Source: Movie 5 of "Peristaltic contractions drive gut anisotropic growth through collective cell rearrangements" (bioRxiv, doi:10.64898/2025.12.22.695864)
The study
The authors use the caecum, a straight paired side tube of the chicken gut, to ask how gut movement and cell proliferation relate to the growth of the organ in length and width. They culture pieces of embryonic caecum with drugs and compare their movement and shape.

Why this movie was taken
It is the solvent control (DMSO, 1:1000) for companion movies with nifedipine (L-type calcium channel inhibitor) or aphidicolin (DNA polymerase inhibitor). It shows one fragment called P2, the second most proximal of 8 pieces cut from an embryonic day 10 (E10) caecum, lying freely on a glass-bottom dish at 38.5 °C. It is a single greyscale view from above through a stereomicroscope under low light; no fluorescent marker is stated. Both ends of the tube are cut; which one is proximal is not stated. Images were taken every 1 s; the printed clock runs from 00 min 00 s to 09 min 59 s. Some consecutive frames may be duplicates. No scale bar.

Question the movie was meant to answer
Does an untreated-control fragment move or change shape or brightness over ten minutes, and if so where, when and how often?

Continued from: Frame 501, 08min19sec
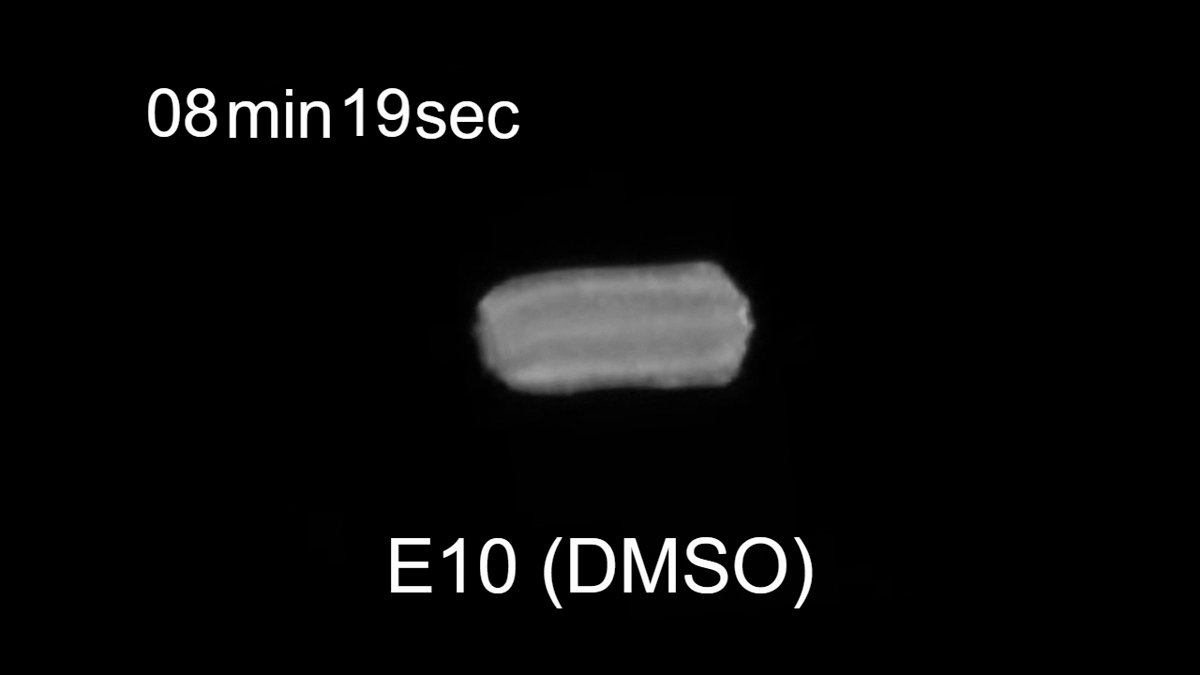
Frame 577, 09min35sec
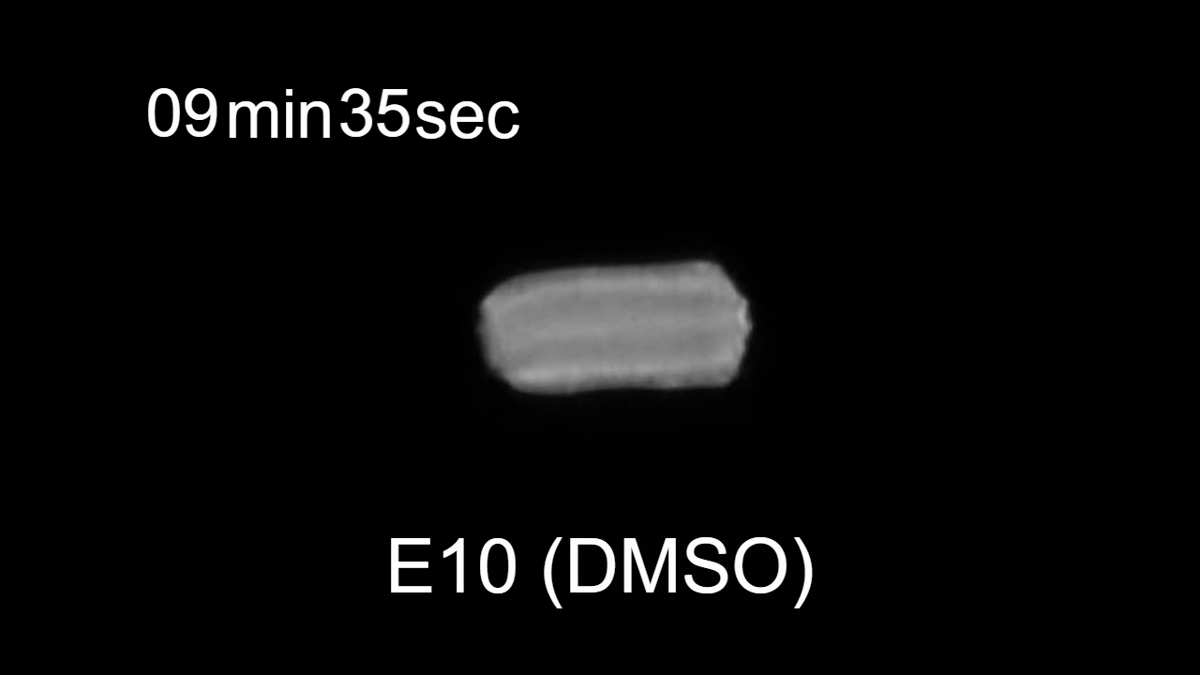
The fragment rests throughout these 76 s, with no sixth contraction ring. Its sides and ragged tip hold their contour and the lengthwise bands stay continuous, while the tube shortens by only 1-2%, mostly at the rounder cut end. This is probably the slow tail of recoil from the fifth wave, though slight settling of a free piece could add to it. The inner edge at the rounder end grows fainter as that end draws in, so its visibility seems to vary with how the severed wall lies. A full wave would have left the tube longer for tens of seconds, so one is unlikely to have been missed; a weak twitch could have been.

About 115 s have passed since the fifth wave began, nearly twice the 60 s before it. The short interval therefore did not start a steady faster rhythm. Circular muscle has probably recovered, and the pause again points to irregular initiation. Whether the next wave would keep alternating direction remains untested.

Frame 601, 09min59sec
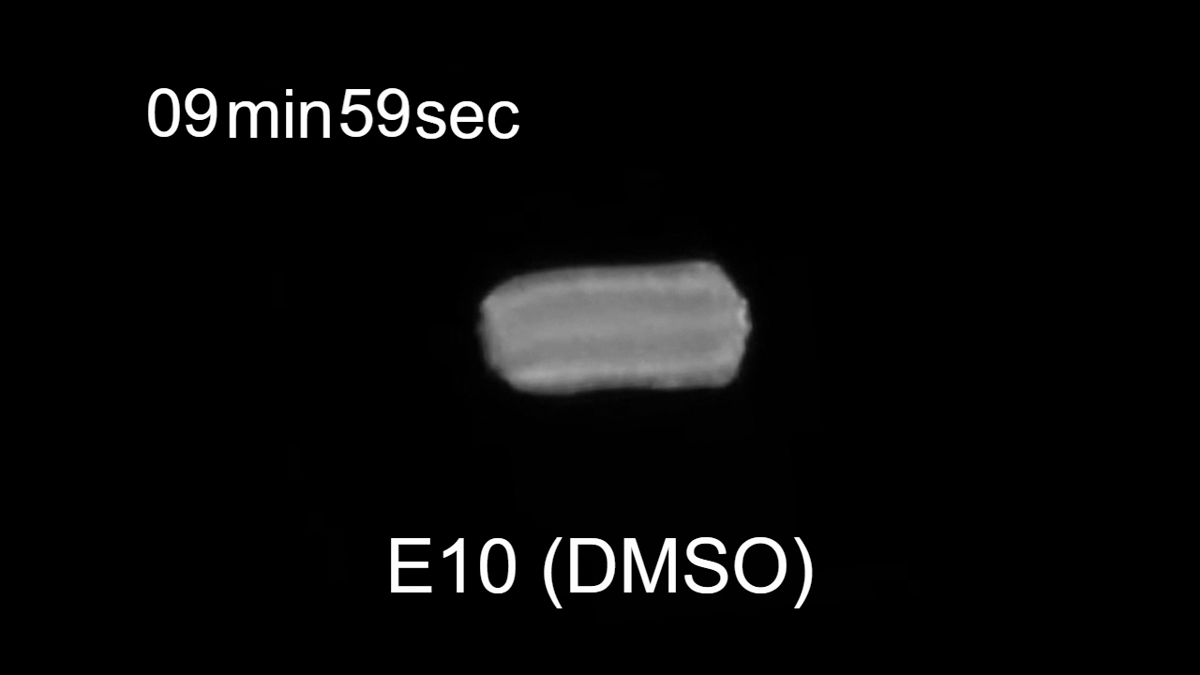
The fragment stays at rest to the end of the movie, with no sixth contraction ring and no sign of one starting at either cut end. Its outline, length and lengthwise bands hold still over these 24 s, so recoil from the fifth wave is essentially over. Any remaining muscle tone must be steady.

The final pause has reached about 140 s, still within the longest interval seen, roughly 165 s, so it does not show that activity is failing. In ten minutes the control piece made five full-length waves, each lasting about 10 s and starting at intervals of about 60 to 165 s. Conduction and recoil repeated closely while the timing varied. This suggests reliably coupled circular muscle driven by irregular initiation near either end, probably when a group of cells happens to reach threshold. Whether these waves need L-type channels is for the nifedipine movie to test, and ten minutes is too short to judge growth.

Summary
The fragment behaves as a self-exciting muscular tube. Circular muscle probably contracts as excitation passes between coupled cells, so a squeeze travels along the wall and pushes tissue out along the axis. Calcium and voltage are not imaged. Five waves crossed the piece, starting at about 0:30, 3:17, 4:43, 6:38 and 7:37. Each front crossed in roughly 7-10 s, narrowed the tube locally by about a tenth and lengthened it by 11-12%. The area seen from above rose by about 5%, as a tube of constant volume predicts. All five waves alternated in direction, beginning with the rounder end, so cells near either cut can lead. After each wave the wall lost half of its extra length in 6-10 s and three quarters in about 25 s, then crept back for a minute or more, as viscoelastic recoil with fading tone would give. Starts were 60-165 s apart, while conduction and recoil varied much less. The piece then rested from about 8:19 to 9:59, ending within about 1% of its starting length and with the same shape. The changes were therefore reversible, with no measurable growth.

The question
Yes: the control fragment moves and changes shape, and the movie answers this clearly. Five rings cross the whole length from one cut end to the other, at about 0:30-0:41, 3:17-3:27, 4:43-4:53, 6:38-6:47 and 7:37-7:47. Intervals are about 165, 85, 115 and 60 s, and a final pause of about 140 s has no wave. Between waves no local twitch rises above the noise. Brightness also changes: the tissue inside the ring dims by 10-20%, with a zone ahead 3-5% brighter. This could reflect wall thickness, folding or lumen contents; shallow constrictions also look darker in other chick gut recordings, where less light passes through (PMC5319669). In the companion movies, the nifedipine fragment shows no wave in ten minutes, while the aphidicolin fragment also makes five, about 70-240 s apart. One piece each cannot define a typical rate or show that DMSO has no effect.

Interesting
1. Direction alternates through all five waves. The end last squeezed may become more excitable, or two independent sites may lead by chance, about one in sixteen for equal ends. In the aphidicolin fragment four of five waves start at the same end, so alternation is not a general rule. Both-way conduction is clear. Hour-long calcium imaging of many pieces would test it, as would stretching one end.

2. The wall recovers slowly. At 7:37, 60 s after the fourth wave began, the tube was still about 2% longer than at the start, yet by 9:59 it was back. Frequent waves might therefore hold the tissue stretched and so favour lengthening; the slow recovery is clear, the growth link is a guess. Pacing pieces at different rates and measuring resting length over hours would test it, with blebbistatin separating muscle tone from passive recoil.

3. Timing varies more than conduction, so initiation probably sets the rhythm. I am moderately sure. Earlier work on the same organ found that every isolated piece has its own latent rhythm, and that at E12 a forced contraction delays the next spontaneous one (PMC11903454), so each wave here may reset the piece's clock. The pacemaker could be muscle or interstitial cells of Cajal. Comparing wave rates in pieces of different length, with calcium imaged in both cell types, would test which; tetrodotoxin would test for a neural contribution.

